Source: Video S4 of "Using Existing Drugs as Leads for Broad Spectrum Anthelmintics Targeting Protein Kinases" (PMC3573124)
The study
The authors look for protein kinases conserved across nematodes, pick existing compounds known to bind related kinases, and test them on the free-living worm Caenorhabditis elegans and on parasitic nematodes.

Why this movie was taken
It is one of the selected videos of the C. elegans screen; Video S1 is the matching control. About 20 L1 larvae per microtiter well were kept in 50 µl nematode growth medium with 1% E. coli and compound dissolved in DMSO; motility was compared with DMSO-only wells at 48 h and worms were checked by eye at 72 h, around the adult stage. The worms here received compound 8 (HA1077), an inhibitor of protein kinase A and Rho-associated kinase, among other targets. The text says the selected C. elegans videos were taken at 20 ppm. Single view through a microscope, no fluorescent marker described. The strain, the exact time after treatment, the frame interval and the scale are not stated.

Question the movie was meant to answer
How do C. elegans move and look when exposed to compound 8?

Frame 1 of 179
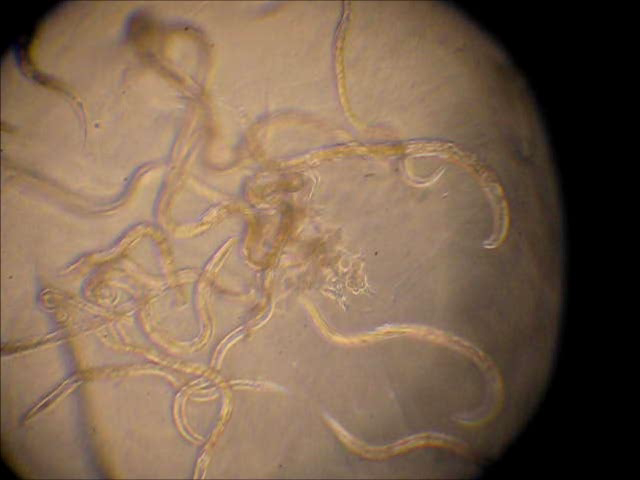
The system is a small population of C. elegans in liquid, each worm a pressurised tube of cuticle and hypodermis around gut and gonad. Four strips of body-wall muscle bend it: cholinergic motor neurons contract one side while GABAergic neurons relax the other, and in other work healthy worms in liquid thrash about once or twice per second. HA1077 tests how far this system depends on its kinase targets. In C. elegans, protein kinase A promotes transmitter release at neuromuscular junctions. Rho-kinase (LET-502) drives actomyosin contraction, best known in the elongating embryonic epidermis and the contractile spermatheca, so its inhibition need not stop striated body-wall muscle directly.

At the start, the worms look intact and turgid, with smooth outlines and granular contents that are probably mostly gut. Their long bodies suggest growth beyond L1, though without a scale I cannot stage them. Most hold curves, hooks or loops rather than lying rod-straight, so muscle tone is uneven along the body, but a still cannot separate active bending from a held posture. Many are tangled around a clump, possibly bacteria and debris; blurred worms may simply lie at other depths. Whether they are paralysed, slowed or thrashing must come from later frames.

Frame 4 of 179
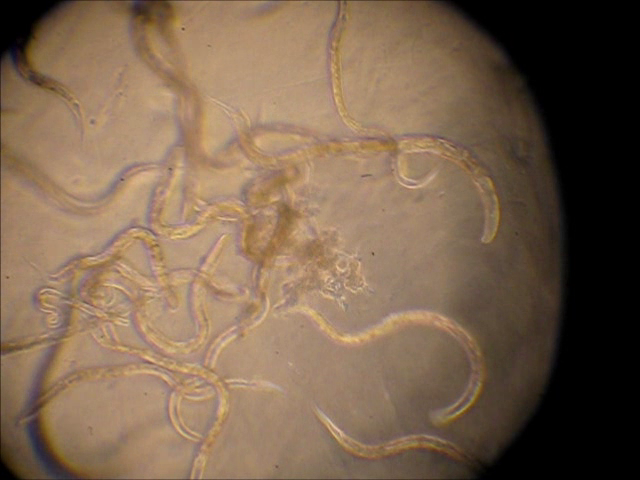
At least some worms still have working neuromuscular drive under HA1077, so the population is not uniformly paralysed. The worm along the lower left edge goes from nearly straight to a deep arc over successive frames. The free worm below the clump raises its mid-body crest and shifts its hooked end, while the looped worm near the upper edge draws its loop narrower. These shape changes differ from worm to worm, so the small drift and focus shift of the whole field cannot explain them. They probably reflect contraction of muscle on one side and relaxation on the other, which would mean that any loss of protein kinase A activity has left enough transmitter release to bend the body.

Several worms knotted in the lower left tangle keep almost the same loops and hooks. They may be sluggish, mechanically trapped or simply between bends; this interval is too short to decide. Without a frame interval, bending rate cannot be compared with healthy thrashing.

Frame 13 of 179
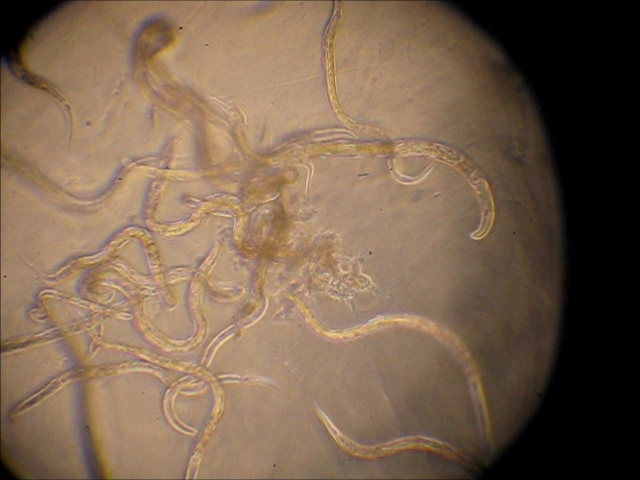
The motor circuit of at least one worm can still reverse a bend, which is stronger evidence of working drive than a single curl. The blurred worm at the lower left swings from its deep arc to an arc facing the opposite way, then straightens again, covering much of a thrashing cycle. This suggests that excitation and relaxation still alternate between its dorsal and ventral muscles, and argues against a fixed contracture.

Other worms act more locally. The free worm below the clump opens its terminal hook fairly quickly, then holds the extended posture, while the long worm beside the clump curls only its blunt tip, probably the head. The worm near the upper edge shifts its loop and trunk. Most tangled worms keep their main bends while the lower-left worm reverses, making a pause between bends less likely for them; reduced drive or entanglement remain possible. This unevenness need not come from HA1077: in the DMSO control movie, too, moving worms lie beside ones that keep their bends.

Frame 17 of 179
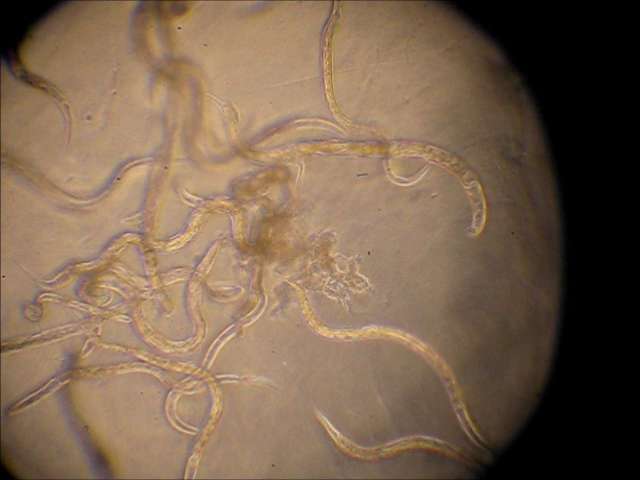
Motor drive above the clump is now strong enough to bend long stretches of trunk. After almost no change at first, the crossing bodies there sweep quickly from a fairly straight diagonal into an S, while the loop of the looped worm rises toward the upper edge. More than one body runs through this crossing, so the opposed bends may belong to two worms and cannot be read as one travelling wave; the fast sweep still shows that drive reaches beyond the head in at least one of them under HA1077. At the same time a blurred limb swings down from the crossing until it lines up with the short upright tip left of the clump. The apparent lengthening of that tip is therefore overlap, and the limb may be bending actively or being pulled.

The free worm below the clump lowers its crest, so its earlier extended posture was not a lasting hold. The long worm beside the clump uncurls its blunt tip, and the blurred lower-left worm bends again. Most of the tangled group, and the worm at the bottom, keep their bends, so activity remains sharply uneven. Local drag or reduced drive could both explain this.

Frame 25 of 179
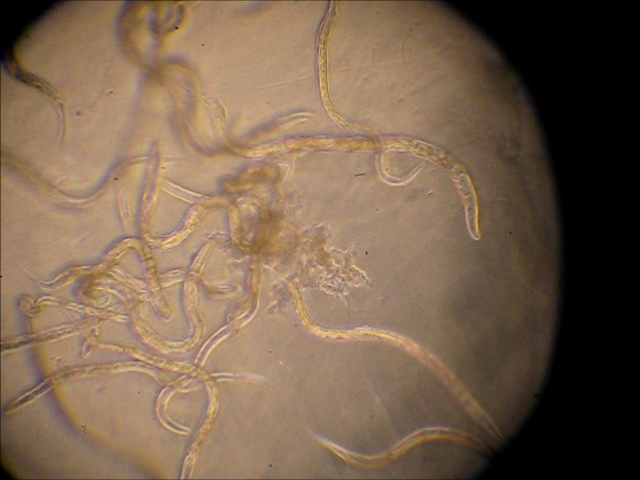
Bending activity under HA1077 is spreading to more worms. The worm at the bottom, quiet until now, dips its tapered end and shifts its crest farther along the body, against the slight drift of the field, as a travelling bend would. The free worm below the clump flattens, while the blurred lower-left worm straightens, pauses, then quickly bends deeply to the same side, so its motor drive is repeated but irregular.

Even in the tangle, one worm briefly hooks its tip and straightens it while its main loop stays put. That worm is not fully paralysed; probably its head or tail muscles still fire while entanglement or weak drive limits the trunk.

Left of the clump, the blurred limb fades and moves aside, leaving the upright tip of the separate worm clear beneath it, while a second end there extends from the clump and straightens. The bodies crossing above the clump largely keep their S.

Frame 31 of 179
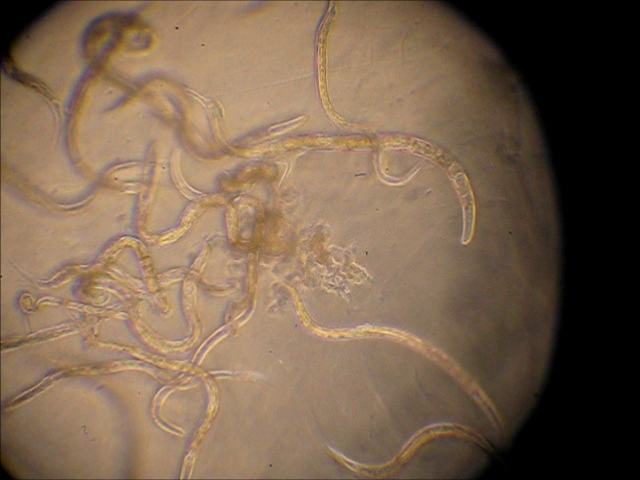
The looped worm near the upper edge is now making a large whole-limb bend, so its motor circuit can recruit long stretches of body-wall muscle under HA1077. Its limb hangs nearly straight at first, bows outward quickly, then largely holds a broad C while its far end hooks back toward the clump, and the loop itself shifts sideways. The limb also sharpens as it swings, so part of the motion is probably in depth.

The blurred lower-left worm again reverses its arc, confirming repeated dorsal-ventral alternation. More locally, the free end left of the clump curls upward, the bottom worm deepens its wave, and the long worm's blunt tip flexes slightly inward. That tip is now sharp enough to show a clear, rounded tube, probably the pharynx, ending where the granular gut begins. This makes it the head and its flexing most likely the work of head and neck muscles.

A pointed end emerging beside the crossing above the clump confirms that several bodies overlap there. The tangle keeps its main bends, leaving entanglement and reduced drive unresolved.

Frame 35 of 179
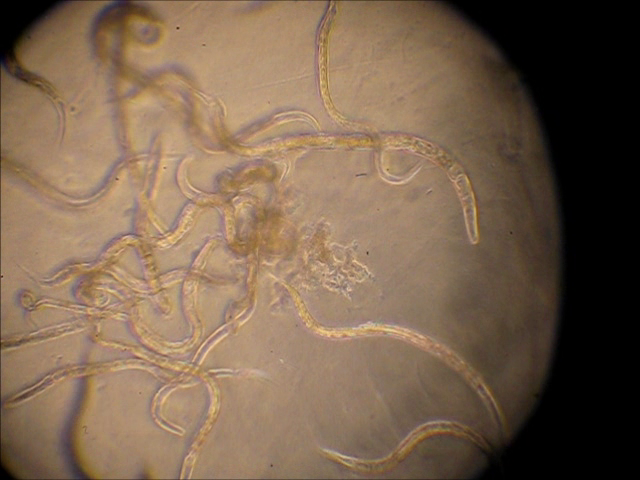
The looped worm near the upper edge now completes a return stroke, so the broad C I called largely held was one phase of a bend. Its outward-bowed limb swings steadily back until nearly straight, and its far end sweeps across its neighbour and down toward the clump. The muscle on the contracted side has probably relaxed while the opposite side shortened, although the limb's changing focus means some of the swing is in depth. The blurred lower-left worm also reverses its arc again, so alternation persists in more than one animal under HA1077.

Above the clump, a slender end lengthens and quickly arches into a hook, then holds it. The long worm's blunt tip straightens from its inward flex. In the tangle, a short tip unhooks while the main loops barely change, which again favours weak or obstructed trunk bending over complete paralysis.

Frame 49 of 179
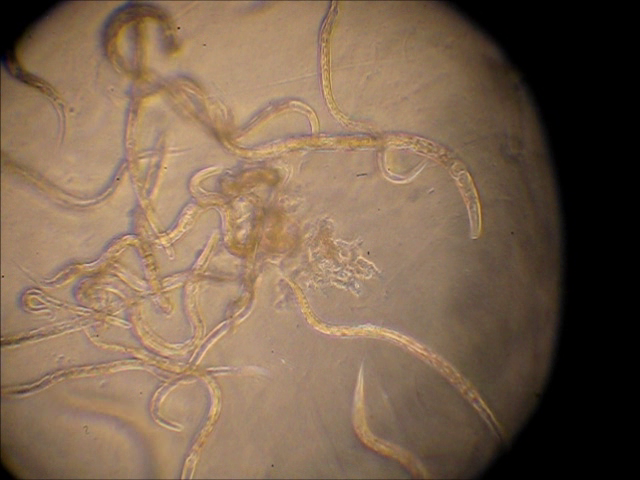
Strong trunk bending now appears in the bottom worm, so its earlier modest waves understated what its body-wall muscle can do under HA1077. Its tapered end first dips and flexes only slightly, then swings steeply upward late in the interval and stays raised, while the crest behind it moves out of view. Deep contraction on one side, probably with relaxation opposite, would produce this stroke. The blurred lower-left worm again reverses its arc, then sweeps its body nearly sideways. Both animals lie largely clear of the tangle, which fits reduced mechanical drag.

The coil near the upper edge progressively opens into a wide hook, showing that this tight curl is not a fixed contracture. Above the clump, the slender end I described as holding its hook flattens, then arches higher, so that was a pause within repeated bending. Tangled worms still act mostly at their ends: one tip repeatedly flexes and straightens, and a small terminal ring loosens, while the main loops persist. Weak trunk drive and entanglement remain inseparable there.

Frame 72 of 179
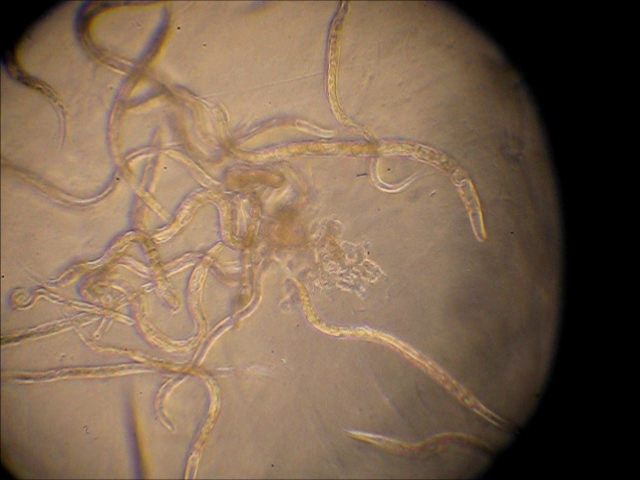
The motor circuits under HA1077 now run at clearly different paces in neighbouring worms. The bottom worm's raised end first holds, then sinks steadily until nearly horizontal, so its posture was a pause before a return stroke. Meanwhile the blurred lower-left worm straightens to upright, returns to an arc and straightens again. Shared drug exposure alone does not explain this spread, so individual drive or drag probably contributes.

The most informative animal is partly trapped beside the clump. Its free end unhooks quickly, pauses, then swings across to bend the opposite way while its base stays put. Dorsal and ventral muscles therefore still alternate there, favouring mechanical restraint over weak drive as what limits this body. The terminal ring in the tangle also opens and re-forms, so the loosening I described earlier was one phase of repeated local flexing.

Near the upper edge, the hook unrolls slowly, then its limb bows outward as the coil becomes a broad crossing loop. The long worm's head flexes inward and recovers twice, about twelve frames apart, so its head circuit is cycling at a fairly regular pace.

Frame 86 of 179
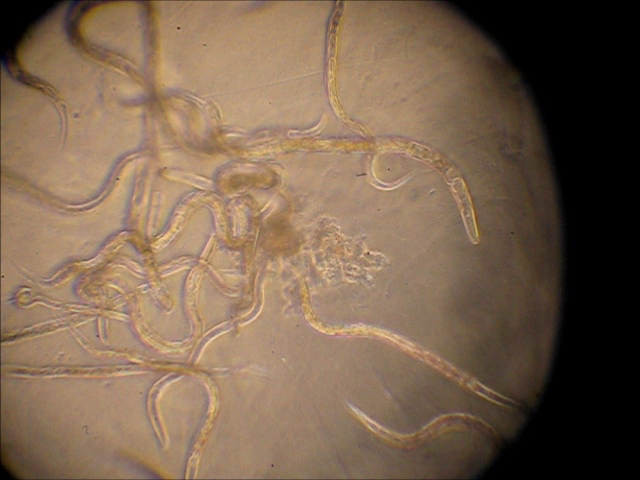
Repeated bending persists in several HA1077-exposed worms, so their motor circuits are restarting strokes rather than fading after one response. The bottom worm, which had sunk nearly flat, quickly lifts its tapered end and deepens the trough and crest behind it, then largely keeps that shape. Near the upper edge, the looped worm's outward-bowed limb straightens early in the interval and stays straight, another return stroke. The blurred lower-left worm sweeps almost out of view.

Partly confined worms still reverse bends at their free ends. The blunt end left of the clump curves one way, straightens and briefly bows the other way, while the neighbouring coils barely change. The slender end above the clump flattens and then turns its tip upward, and the hooked end below the tangle opens steadily. These local reversals probably reflect working dorsal-ventral alternation with the trunk restrained. The tangle's main loops still persist, so weak trunk drive cannot be excluded there.

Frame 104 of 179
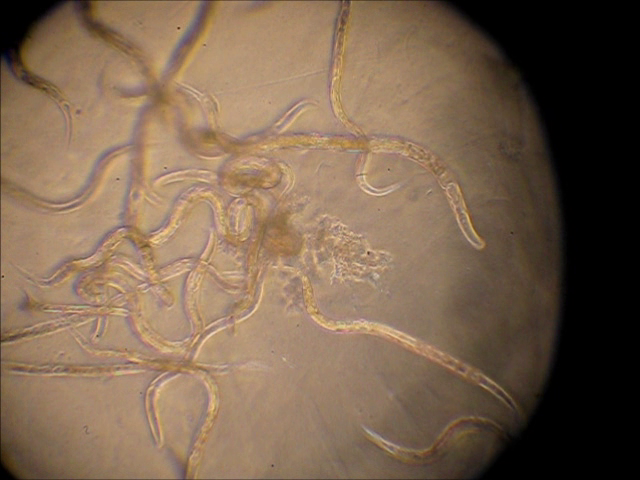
The motor circuits of several HA1077-exposed worms are now cycling, completing strokes and starting new ones. The blunt end left of the clump gives the clearest case: it arches, straightens and arches again while the coil behind it stays put, so its muscles contract and relax repeatedly even where the trunk is restrained. The slender end above the clump rises steadily to near vertical, then quickly tips over, reversing its curvature. That fits excitation passing from one muscle side to the other.

The limb of the looped worm, which I said stays straight, was only pausing: it bows toward the clump, swings back, then tilts abruptly as the coil opens into crossing bodies. Overlap and focus leave its exact path uncertain.

The long worm flexes its head inward, straightens, then bends it the opposite way, so muscles on both sides of the head are being driven in turn. The bottom worm flattens, then rebuilds its wave. The tangle's main loops persist despite changes at its terminal ring, so restraint or weak trunk drive still limits those worms.

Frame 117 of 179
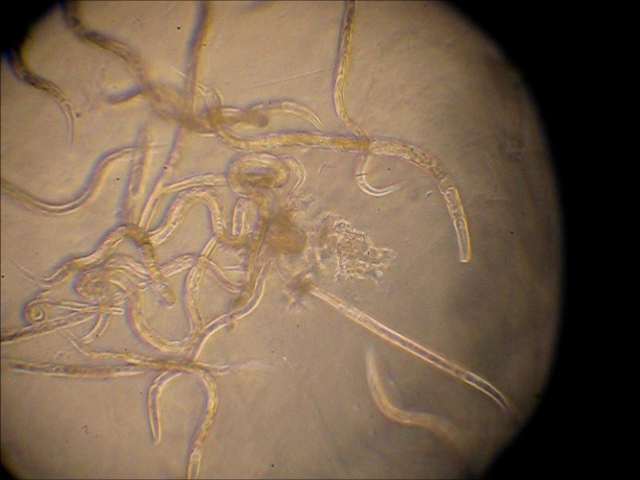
The motor circuits under HA1077 still recruit whole trunks as well as tips. The free worm below the clump loses the bend near its base and becomes almost straight, quickly at the end, probably as the contracted side relaxes. The bottom worm holds its wave, then lifts its tapered end steeply; it blurs as it rises, so part of this stroke is in depth.

The looped worm's limb swings toward the clump late in the interval, exposing a second pointed body that stays nearly upright, so the single limb I followed there was at least partly two overlapping worms. Its loop opens too, and a blunt end emerges to the right, although its owner is uncertain. The slender end above the clump flattens, pauses, then arches with its tip down.

In the tangle, the terminal ring quickly closes into a tight curl and holds it, showing strong local contraction while the main loops persist. The long worm's tip flexes inward, recovers and flexes again.

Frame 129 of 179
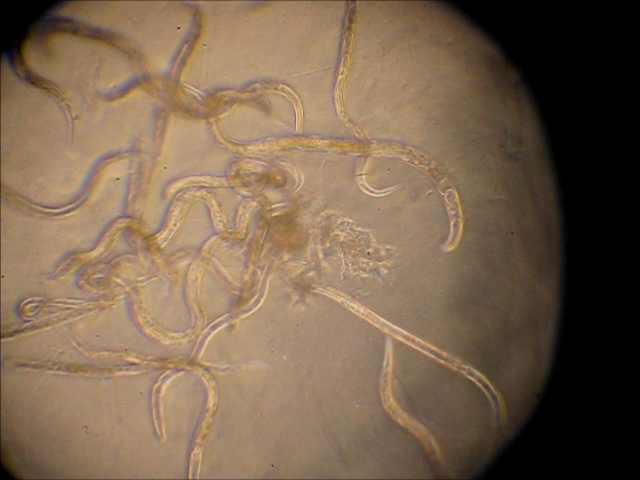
Both ends of individual worms are now bending in repeated strokes under HA1077, so their motor circuits still cycle between contraction and relaxation. Above the clump, the slender end hooks, opens briefly and hooks again more deeply. The long worm's head likewise flexes inward, straightens and flexes again, probably as opposing muscles take turns. Its rear changes too: the straight stretch that ran into the crossing lifts into a bend, so this worm is not moving only at its head, although crossing bodies could be pulling it. Near the upper edge, the far end of the looped worm's swinging limb comes into view and curls sharply, then partly unbends. A neighbouring trunk arches over late and quickly.

The free worm below the clump stays nearly straight at first, then bends its tapered end downward while its base hardly moves. The bottom worm sharpens early and then largely holds its S, supporting the reading that its last stroke was partly in depth.

In the tangle, the terminal ring relaxes into a narrow open loop, so its tight curl was not a lasting contracture. Main loops there still persist.

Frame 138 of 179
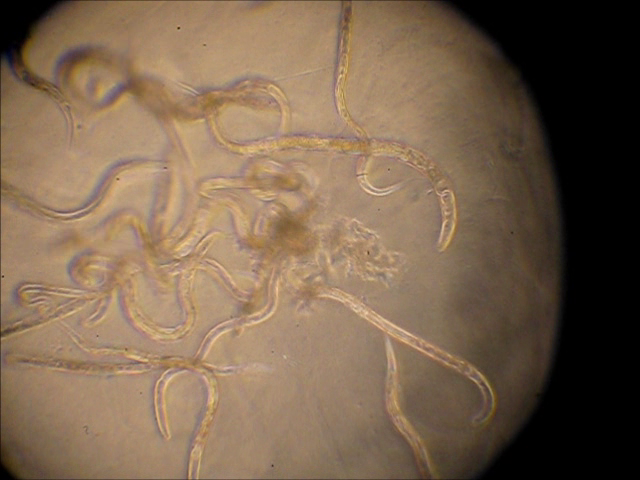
The looped worm near the upper edge now curls its whole end into a ring, so its motor circuit under HA1077 can still contract a long run of muscle on one side. The curl tightens steadily as the end winds inward, then blurs late, so part of the bend is probably in depth. The pointed body beside it sinks out of view, while a slender limb hanging below the crossing separates from its neighbour and swings quickly toward the clump. Coils beside the clump shift the same way at that moment, so they may be pushed or pulled rather than bending themselves.

The free worm below the clump steadily deepens its end bend into a hook, continuing the stroke that began earlier. The long worm's blunt tip flexes inward and straightens again, and the bottom worm's S flattens, ending its hold.

In the tangle, a short pointed tip rises and tilts toward the clump while the large U-shaped loop persists, again showing local drive in a restrained group.

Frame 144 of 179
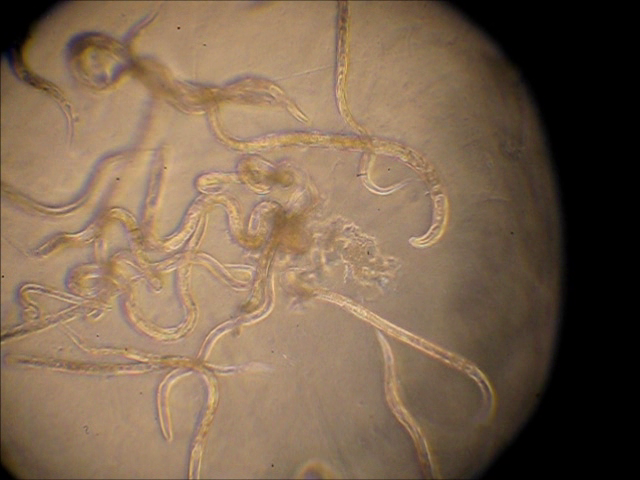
The motor circuits under HA1077 are now driving return strokes in several worms at once, so last interval's deep bends were phases of a cycle. The slender limb below the crossing first bows toward the clump, then swings back through vertical until it slants the opposite way, while the upright body beside it hardly moves. That contrast argues against drift and suggests active bending, though overlap hides which animal owns its lower end.

The free worm below the clump opens its hook until the tip points down, probably as the contracted side relaxes. Above the clump, the slender end blurs and then straightens, so part of its unbending is probably in depth. The long worm holds its blunt tip extended at first, then flexes it steadily inward.

The ring near the upper edge stays closed as a pointed end emerges beside it. In the tangle, the terminal loop opens into a hook late, but the U-shaped loop persists.

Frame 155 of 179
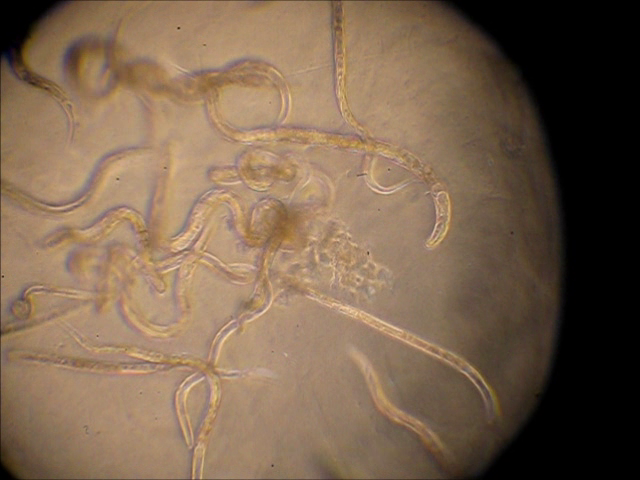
The looped worm's slender limb completes another out-and-back stroke, so its motor circuit still alternates excitation under HA1077. The limb bows deeply away from the clump, holds that arc briefly, then swings back quickly past its starting slant until it hangs over the upright body, which barely moves until then. It sharpens as it bows and fades as it returns, so the stroke is partly in depth.

On the clump side of the crossing, a pointed end flexes down, partly reopens, then curls until it reaches the trunk below. The free worm below the clump hooks its tapered end inward, opens it, then hooks and opens it once more, a repeated local cycle with little movement at its base. The long worm's blunt tip unhooks early and stays extended. The bottom worm swings its tapered end toward the tangle and deepens its S.

The hooked end below the tangle now closes toward its neighbour, so its earlier opening was reversible. The terminal hook curls tightly, while the U-shaped loop blurs but persists, leaving restraint and weak trunk drive unresolved.

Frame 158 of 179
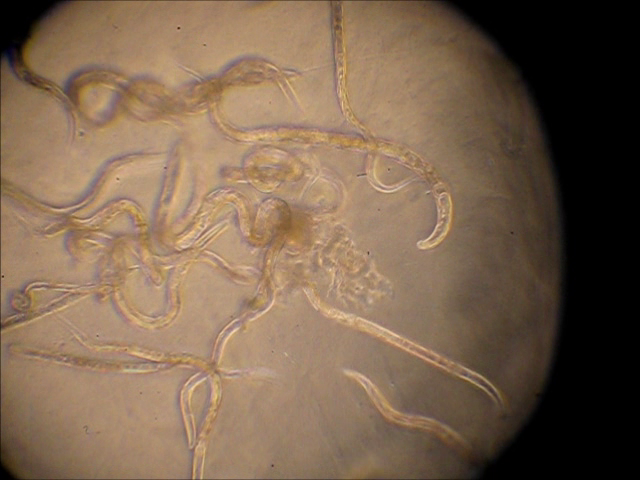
The motor circuits under HA1077 still release bends as well as make them. On the clump side of the crossing, the end that had curled down to the trunk opens progressively into a short slanting tip, probably as its contracted side relaxes, so that tight curl was no lasting contracture. The looped worm's slender limb sweeps on past the upright body and emerges as a bow on the clump side, continuing its return stroke. A faint arc there runs down toward the sinuous coil, so some of what I assigned to the looped worm may belong to that neighbour.

The free worm below the clump unbends its tapered end while a new bend forms near its base, showing that its trunk is not simply held rigid. The long worm's blunt tip, which I said stays extended, flexes slightly inward again. The ring and tangle sharpen late, probably mostly through focus or depth, and the U-shaped loop persists.

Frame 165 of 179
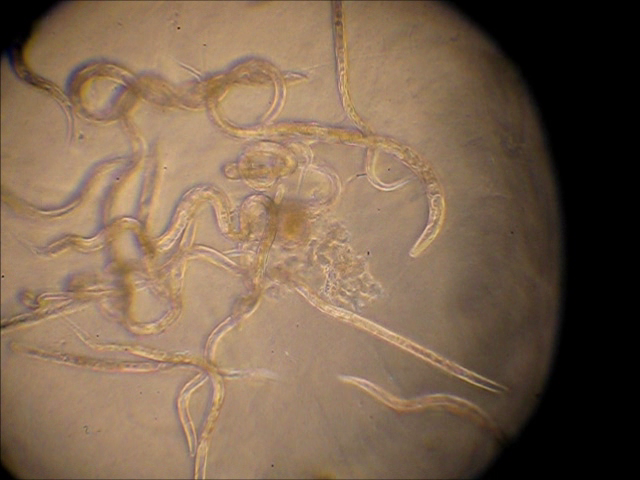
The motor circuits under HA1077 now appear to move even the tangle's main bends, so "persistent" loops there are not rigidly fixed. An arch at the tangle's upper side shifts and re-forms over the U-shaped loop, whose far limb swings inward. The change passes through blur, so part is in depth, and a neighbour could be pulling.

Just before this, the slender bow on the clump side fades beside the upright body. A sinuous limb then sharpens on the other side, running from the ring into the tangle. This is probably the same body making a return stroke, but lost focus breaks its continuity; if so, its movement may be what rearranges the tangle.

At the crossing, the opened tip curls steadily back to the trunk, confirming repeated contraction and release. The free worm below the clump straightens its tapered end, the long worm partly unhooks its blunt tip, and the bottom worm raises a new crest.

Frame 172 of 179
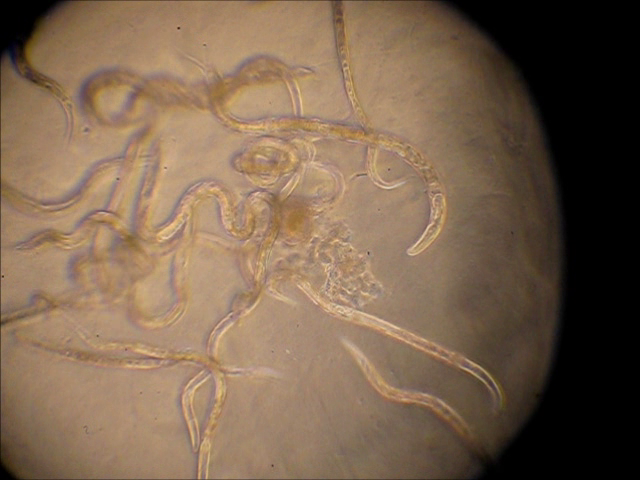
The looped worm's body-wall muscle under HA1077 appears to switch from a multi-bend wave to extension along its slender limb. The sinuous limb loses its opposed curves steadily, becomes nearly straight, then tilts as the ring above it shifts toward the clump and blurs. Relaxation of the contracted stretches would do this, though a pull from either end could also straighten it.

The tangle then rearranges quickly. Its upper arch flattens and its middle balls into a blurred knot, leaving only a narrower U-shaped loop with one clear limb. This strengthens the view that the main loops can move, but focus and overlap hide whether one worm coils actively or drags the others.

At the crossing, the curled tip uncurls only partly, until it hangs nearly straight down to the trunk, so this release is smaller than the last. The free worm below the clump bends its straight tapered end steadily into a hook, the long worm extends its blunt tip and then flexes it inward, and the bottom worm steepens its end. Cycling therefore continues in several animals.

